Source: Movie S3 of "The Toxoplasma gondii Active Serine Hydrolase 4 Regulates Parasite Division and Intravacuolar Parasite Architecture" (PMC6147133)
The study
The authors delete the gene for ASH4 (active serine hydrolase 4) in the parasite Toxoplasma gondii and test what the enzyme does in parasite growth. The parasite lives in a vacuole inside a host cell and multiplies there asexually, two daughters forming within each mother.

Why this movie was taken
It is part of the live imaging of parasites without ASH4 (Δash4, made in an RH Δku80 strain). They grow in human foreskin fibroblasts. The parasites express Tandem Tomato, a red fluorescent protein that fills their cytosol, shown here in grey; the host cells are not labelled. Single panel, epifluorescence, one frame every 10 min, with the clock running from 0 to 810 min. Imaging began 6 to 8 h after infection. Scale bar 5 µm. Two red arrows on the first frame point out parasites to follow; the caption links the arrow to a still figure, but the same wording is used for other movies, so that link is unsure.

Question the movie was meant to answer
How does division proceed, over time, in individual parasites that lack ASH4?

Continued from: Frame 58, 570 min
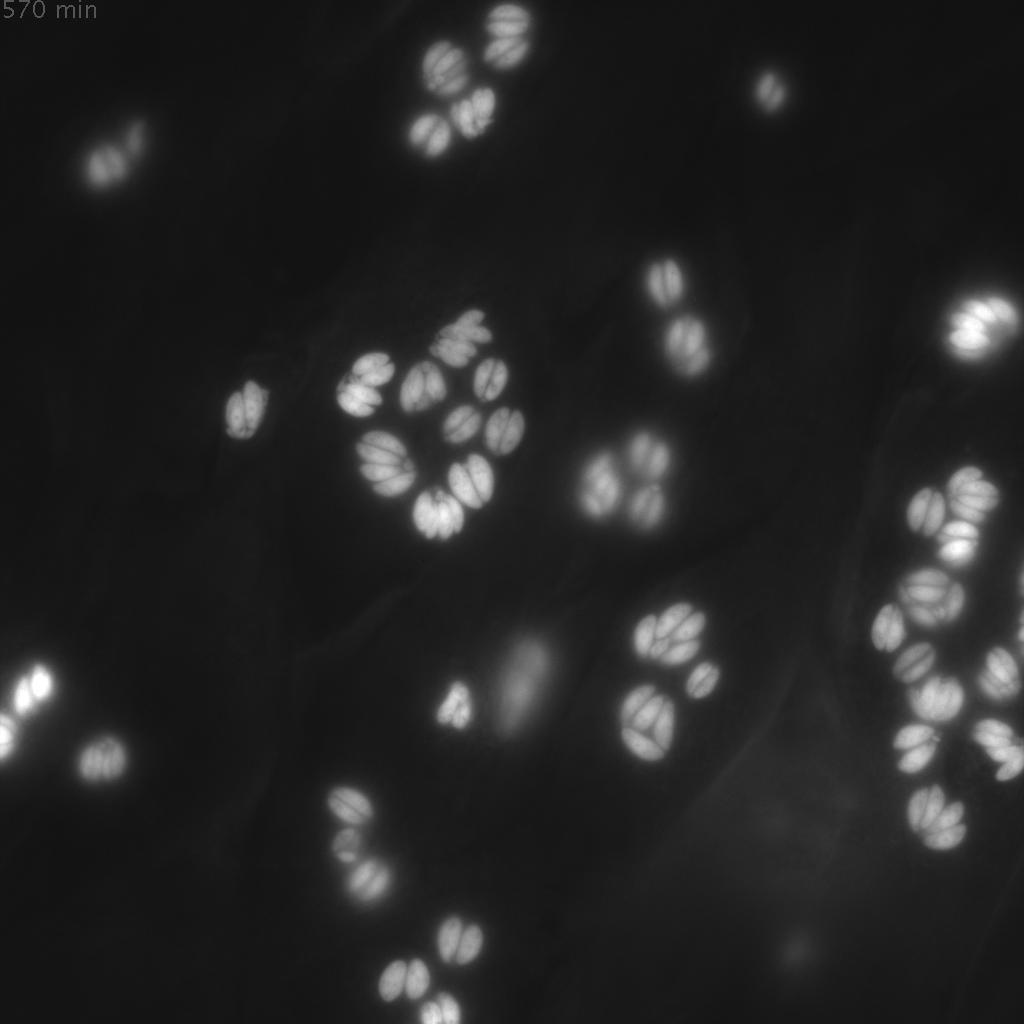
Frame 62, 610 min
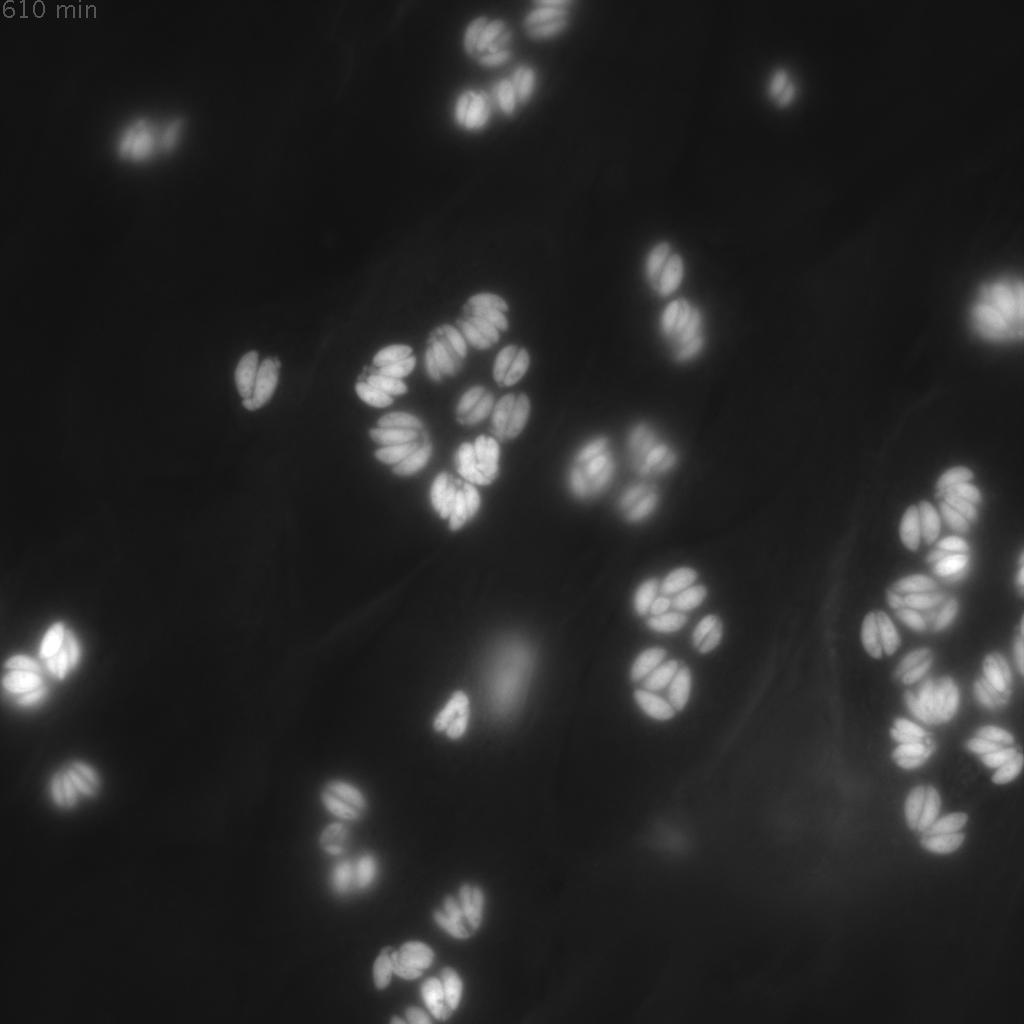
Without ASH4, more pairs are dividing to four, and each still does so abruptly once its daughters emerge. In the large cluster, the pair next to the basal four stays smooth through 590 min, turns jagged at 600 min and is about four blunt lobes by 610 min. A V-shaped pair in the right-hand row goes jagged at 580 min and is also about four by the end. At the bottom edge, one pair becomes lobed by 590 min and its neighbour follows 10-20 min later, consistent with separate vacuoles keeping their own timing.

The newly formed four atop the large cluster closes from ragged lobes into a neat parallel stack, probably as the daughters' shapes settle after emergence. The once-beaded lone pair does the opposite, opening into a V that remains joined at one end, probably a basal tether. The older mid-field fours shift slightly; a small round lobe now sits among one, either leftover cytoplasm or a parasite seen end-on.

Both arrowed parasites still show no multiplication.

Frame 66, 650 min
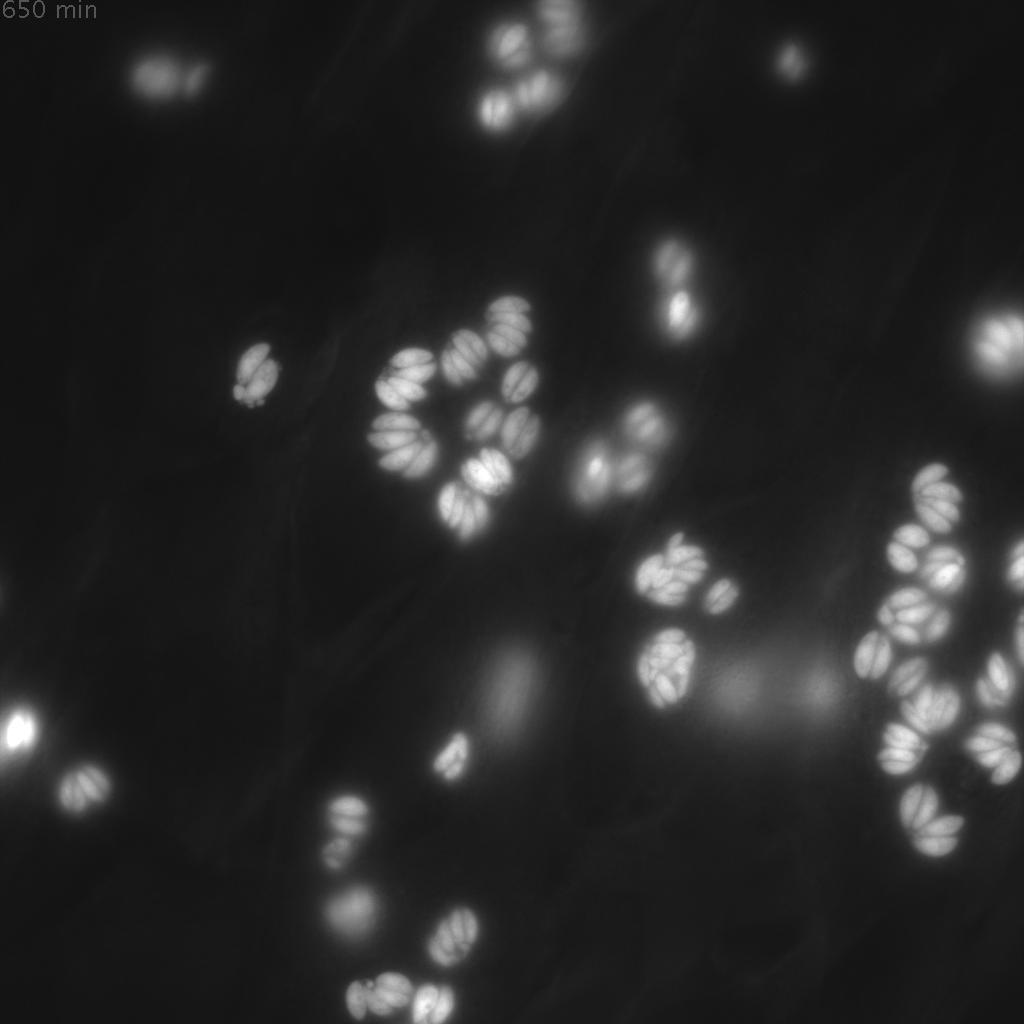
Without ASH4, the oldest families now attempt a third round, from four toward eight. The lower mid-field four is still smooth-sided at 620 min, turns jagged at 630 min and is a compact oval of about eight narrow lobes by 650 min. The four above it becomes irregular at 640 min and is many-lobed at 650 min, with one slim daughter projecting. Their previous emergences began at 280 and 250 min, so a full round took about 6-6.5 h, close to the roughly 7 h cycle assumed for RH parasites in other work (PMC12345243). All members of a vacuole change almost together, which supports continued cytoplasmic sharing. The result is a tight bundle, not yet a clear rosette.

The lone V-shaped pair swells a bead at its basal end from 620 min and carries several by 650 min. Its mother was also beaded before dividing, so new daughters may be assembling here, pushing out maternal cytoplasm.

Recent fours in the large cluster tidy into parallel fans. Neither arrowed parasite visibly multiplies.

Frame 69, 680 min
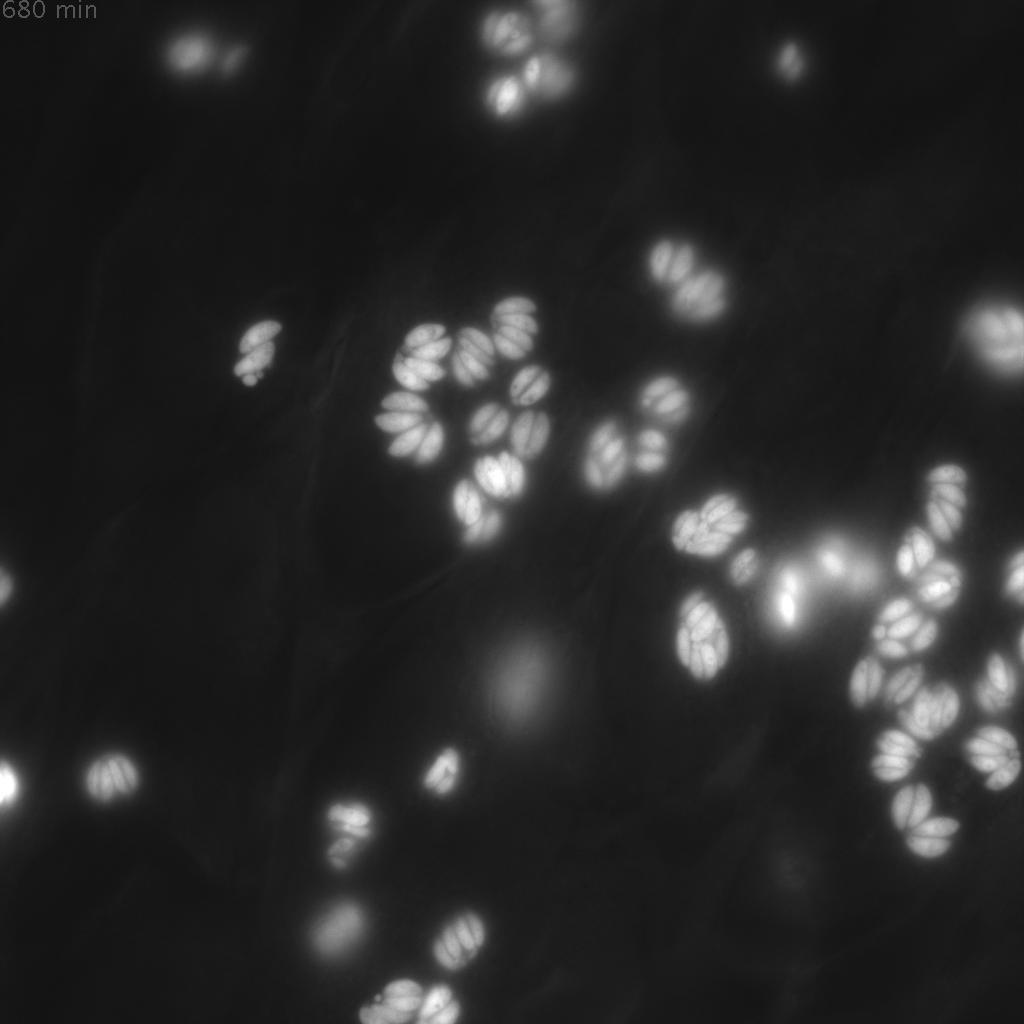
The two oldest families lacking ASH4 have got through their third round and are now settling. The lower eight lengthens from a crowded bundle into a smooth oval of slim, aligned parasites, and the upper one draws in its projecting daughter by 660 min. The new daughters are probably filling out and sliding against each other inside the vacuole. Neither family forms a clear rosette.

Younger families keep their own timing. The pair just above the lower arrowed cluster, still two-lobed at 660 min, turns jagged at 670 min and is rearranging by 680 min, so its sisters are probably releasing daughters together. A pair in the right-hand row only tilts, its two members changing outline without a clear rise in number. At the base of the large cluster, the fan of four splits into two pairs, one tilting out of focus, so sisters can move apart. The lone beaded pair stretches into two staggered parasites with fewer beads, with no daughters yet distinct.

Blurred parasites between these groups regain brightness, probably as their host cell shifts. The upper arrowed parasite remains three-lobed.

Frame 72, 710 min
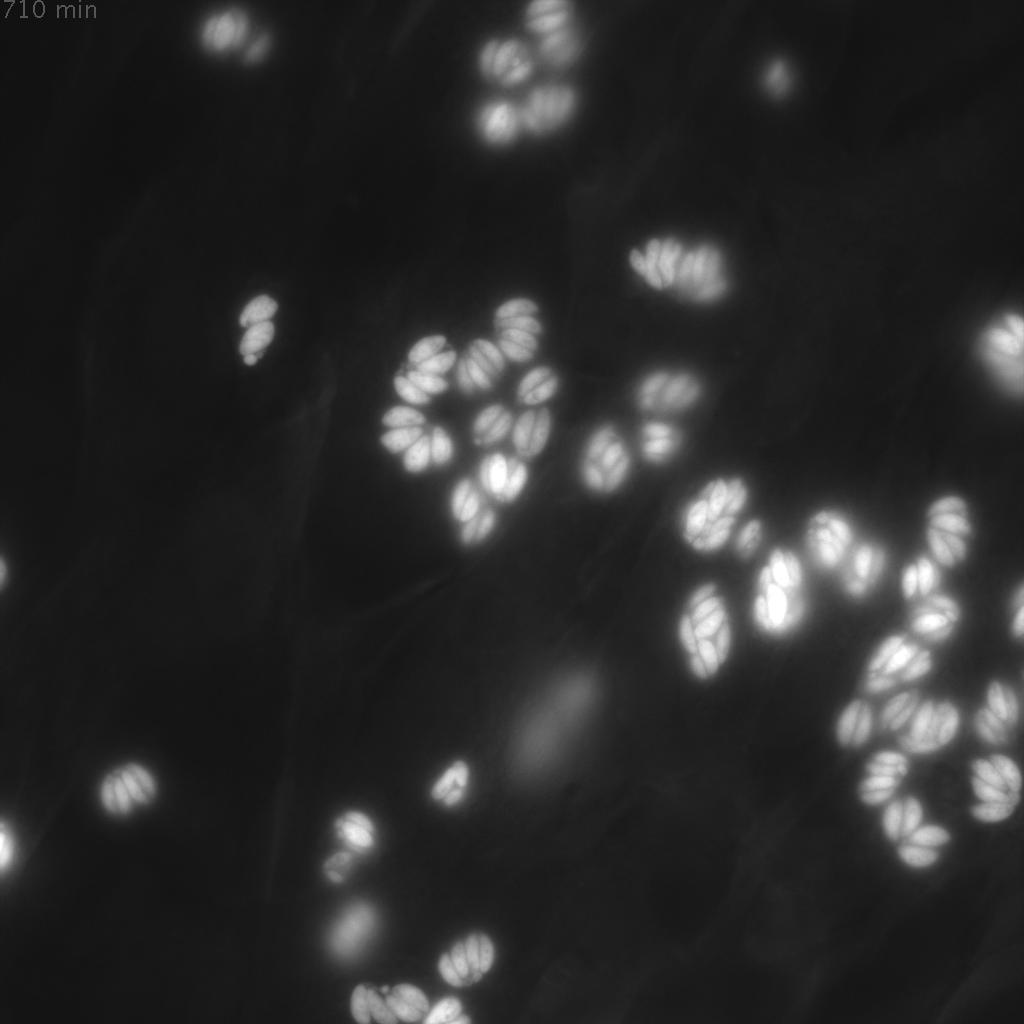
Without ASH4, even slow families complete the step from two to four. Above the mid-field trio, the pair whose neighbour reached four by 490 min still looks two-lobed at 690 min, then opens into about four parasites with one projecting tip by 710 min. It lags that neighbour by over 3 h, showing how far vacuoles differ in timing even side by side.

The lone beaded pair shortens into two broad ovals, the faint seam in one suggesting daughters still inside their mothers, with one main bead left at the end. This fits beads made of maternal cytoplasm displaced during budding, though their identity is unlabelled.

The once-blurred parasites beside the right-hand row come into focus as packed, multi-parasite families. They are probably the three families that left focus near 460 min, because a blurred glow drifted from there toward this place. They thus stayed intact while their host cell moved; their higher count could include divisions that were out of sight. One group in that row compacts from loose lobes into a narrow bundle, probably by repacking, though budding is possible. The two eights hold steady, and the upper arrowed parasite remains three-lobed.

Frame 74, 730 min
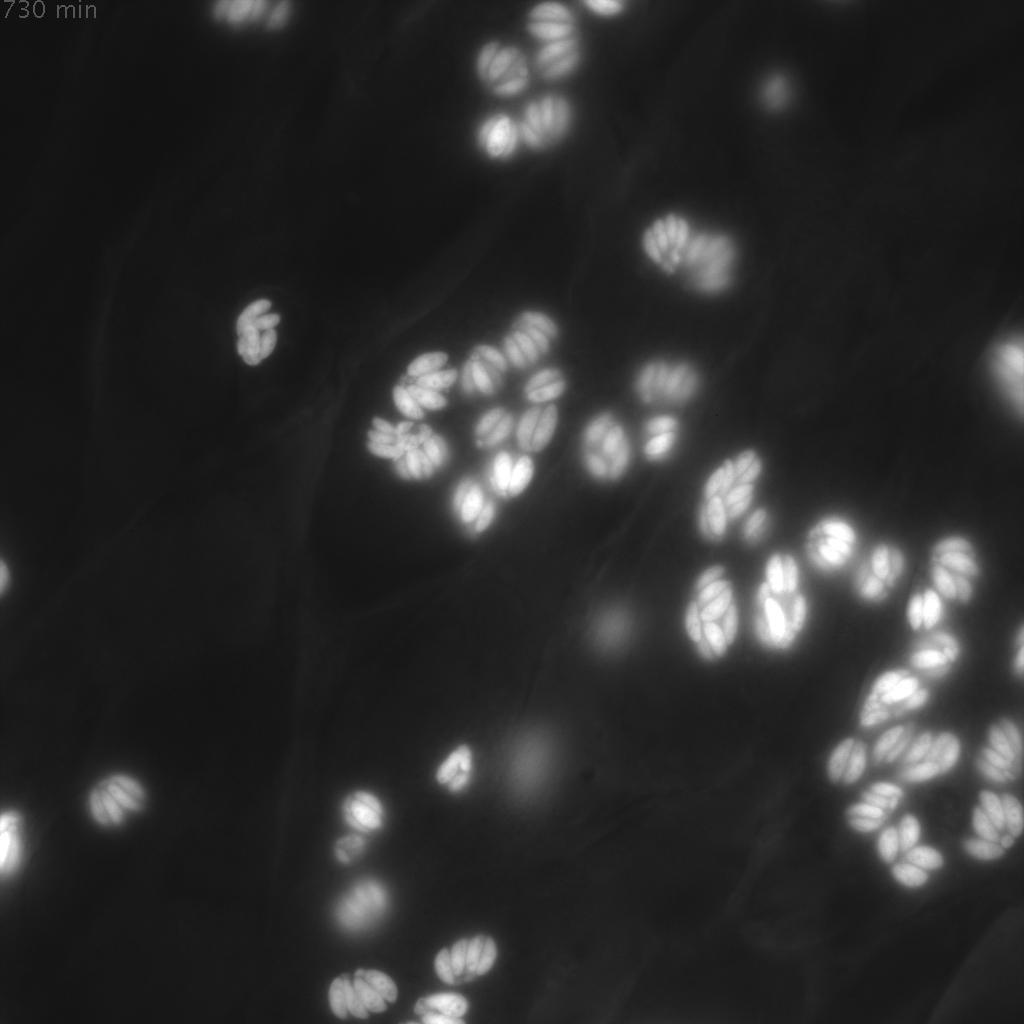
Without ASH4, a second set of families now starts the step from four toward eight. In the large cluster, the lower fan of four at the left edge turns jagged by 720 min and is about eight narrow lobes by 730 min. All four seem to divide nearly together, as in the two older eights, about 6.5 h after this family had itself reached four, while the fan just above it stays coarse.

The lone, once-beaded pair bristles with points at 720 min and is about four distinct parasites, without its end bead, by 730 min, so both mothers released their daughters together. The bead's loss at this step fits leftover maternal cytoplasm being resorbed, shed or hidden among the daughters.

Newer families mostly settle. The ragged group above the mid-field trio becomes a neat fan converging at one end, probably on a residual body. The upper eight stretches into a staggered bundle, so its members still slide past each other. The upper arrowed parasite stays three-lobed.

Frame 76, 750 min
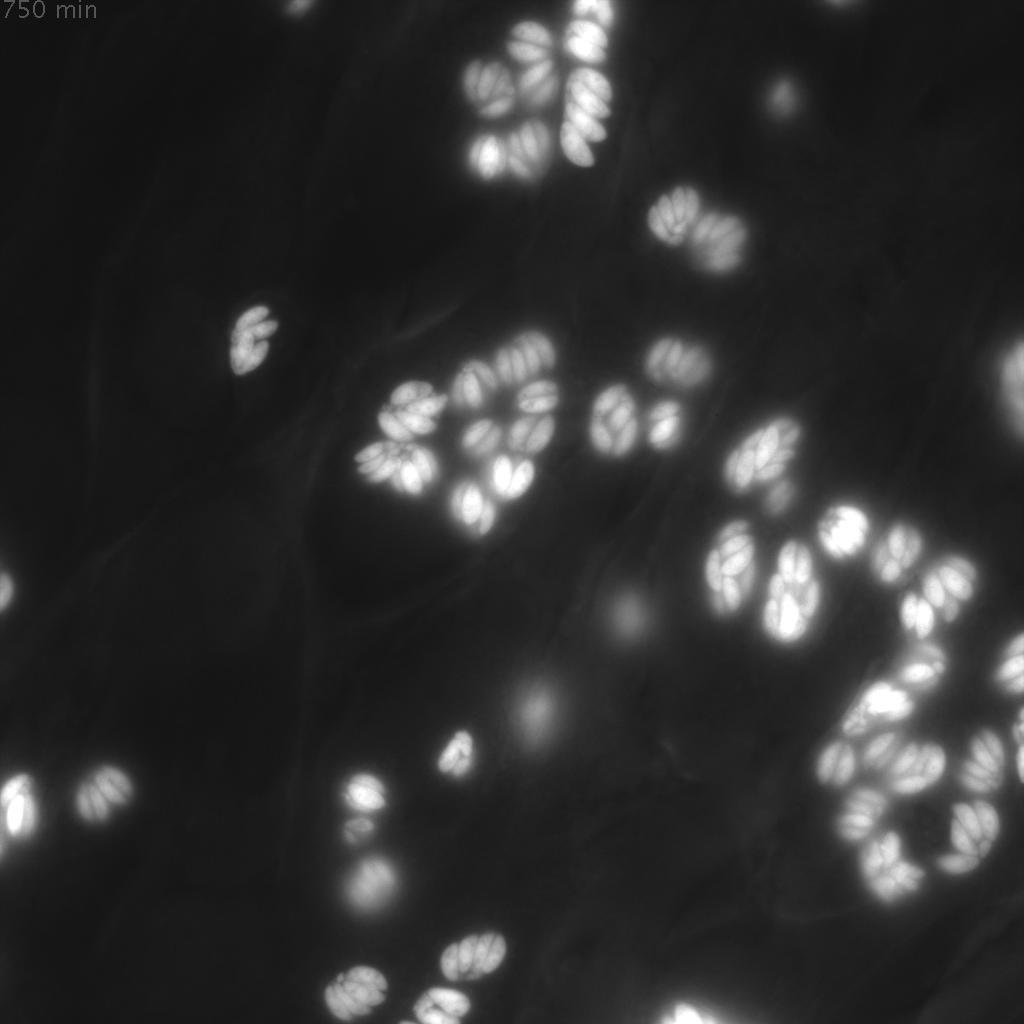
Without ASH4, another family of four probably begins its third round. The splayed four at the lower end of the right-hand row is still four smooth lobes at 740 min, then at least two of its members turn notched or fork-tipped by 750 min, so daughters may be emerging from several mothers together, although the far member is blurred. If so, having swung apart did not abolish their synchrony, which fits a remaining cytoplasmic link at their bases, though that link is not labelled.

The newest eight, at the left edge of the large cluster, smooths from a ragged mass into two opposed fans of slim parasites, repeating the settling phase seen after earlier rounds. The upper mid-field eight draws back into a compact oval, while the lone four stays ragged, its slim tips still splayed. Near the right edge, one member of a family tilts outward, so sisters still change position without forming a clear rosette.

Bright multi-parasite families slide in beside the uppermost group, showing movement rather than division. The upper arrowed parasite remains three-lobed.

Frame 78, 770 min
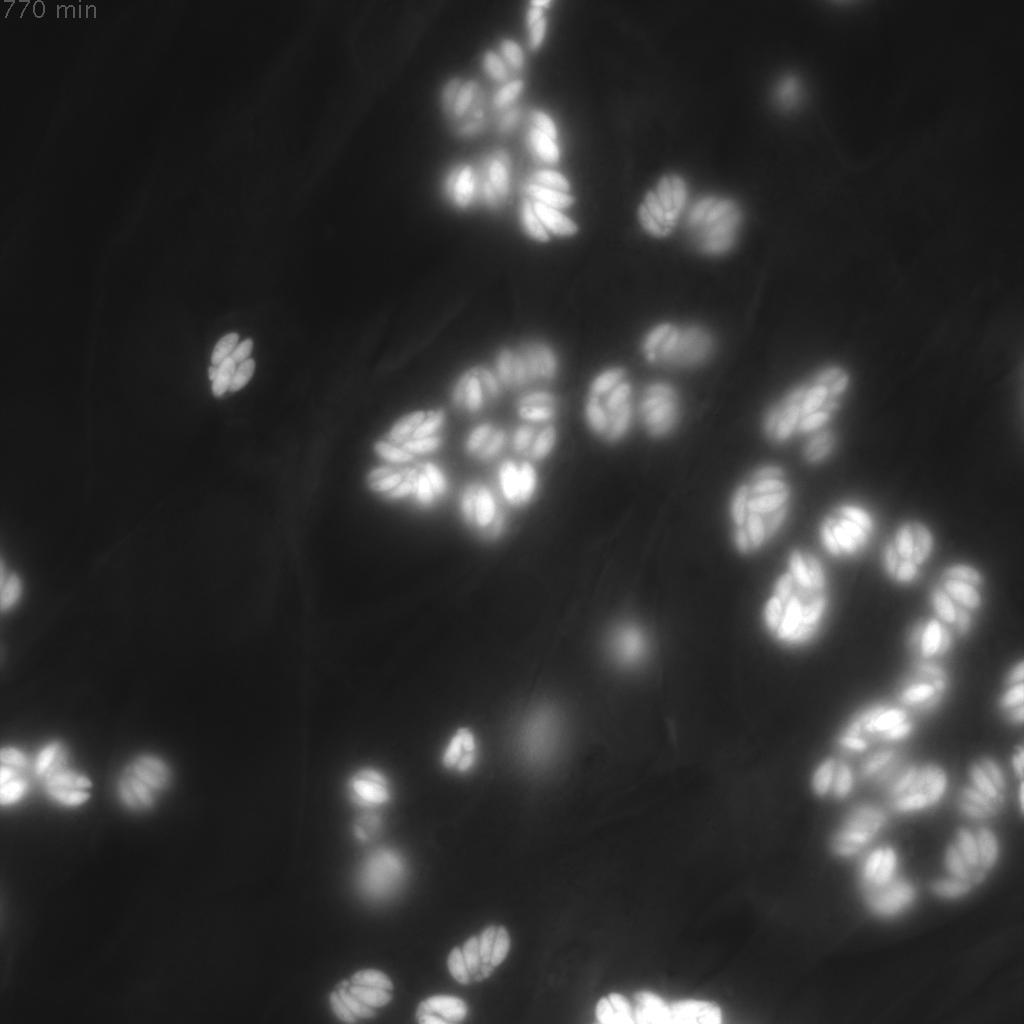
Without ASH4, this interval is mainly repacking of existing families, with no clear new division. In the bright family newly arrived near the left edge, one smooth, seamed oval at 760 min becomes finger-tipped by 770 min while the other tilts. Daughters could be emerging, but the family is moving fast and its members do not clearly increase, so rotation into view is at least as likely.

The lone family of four draws from a ragged stack into a compact bundle of four slim parasites, with small pieces at their basal side that may be residual-body material. The daughters are settling after emergence, as earlier fours did. At the left edge of the large cluster, the upper fan pulls in a projecting tip and aligns its slim members, while bright parasites in the uppermost group splay at one end, probably still held together at the other.

The right-hand family that turned jagged at 750 min blurs into two rounded masses, so eight daughters remain unconfirmed and its notches may have come partly from tilting. The two mid-field eights shift apart intact, and the upper arrowed parasite remains three-lobed.

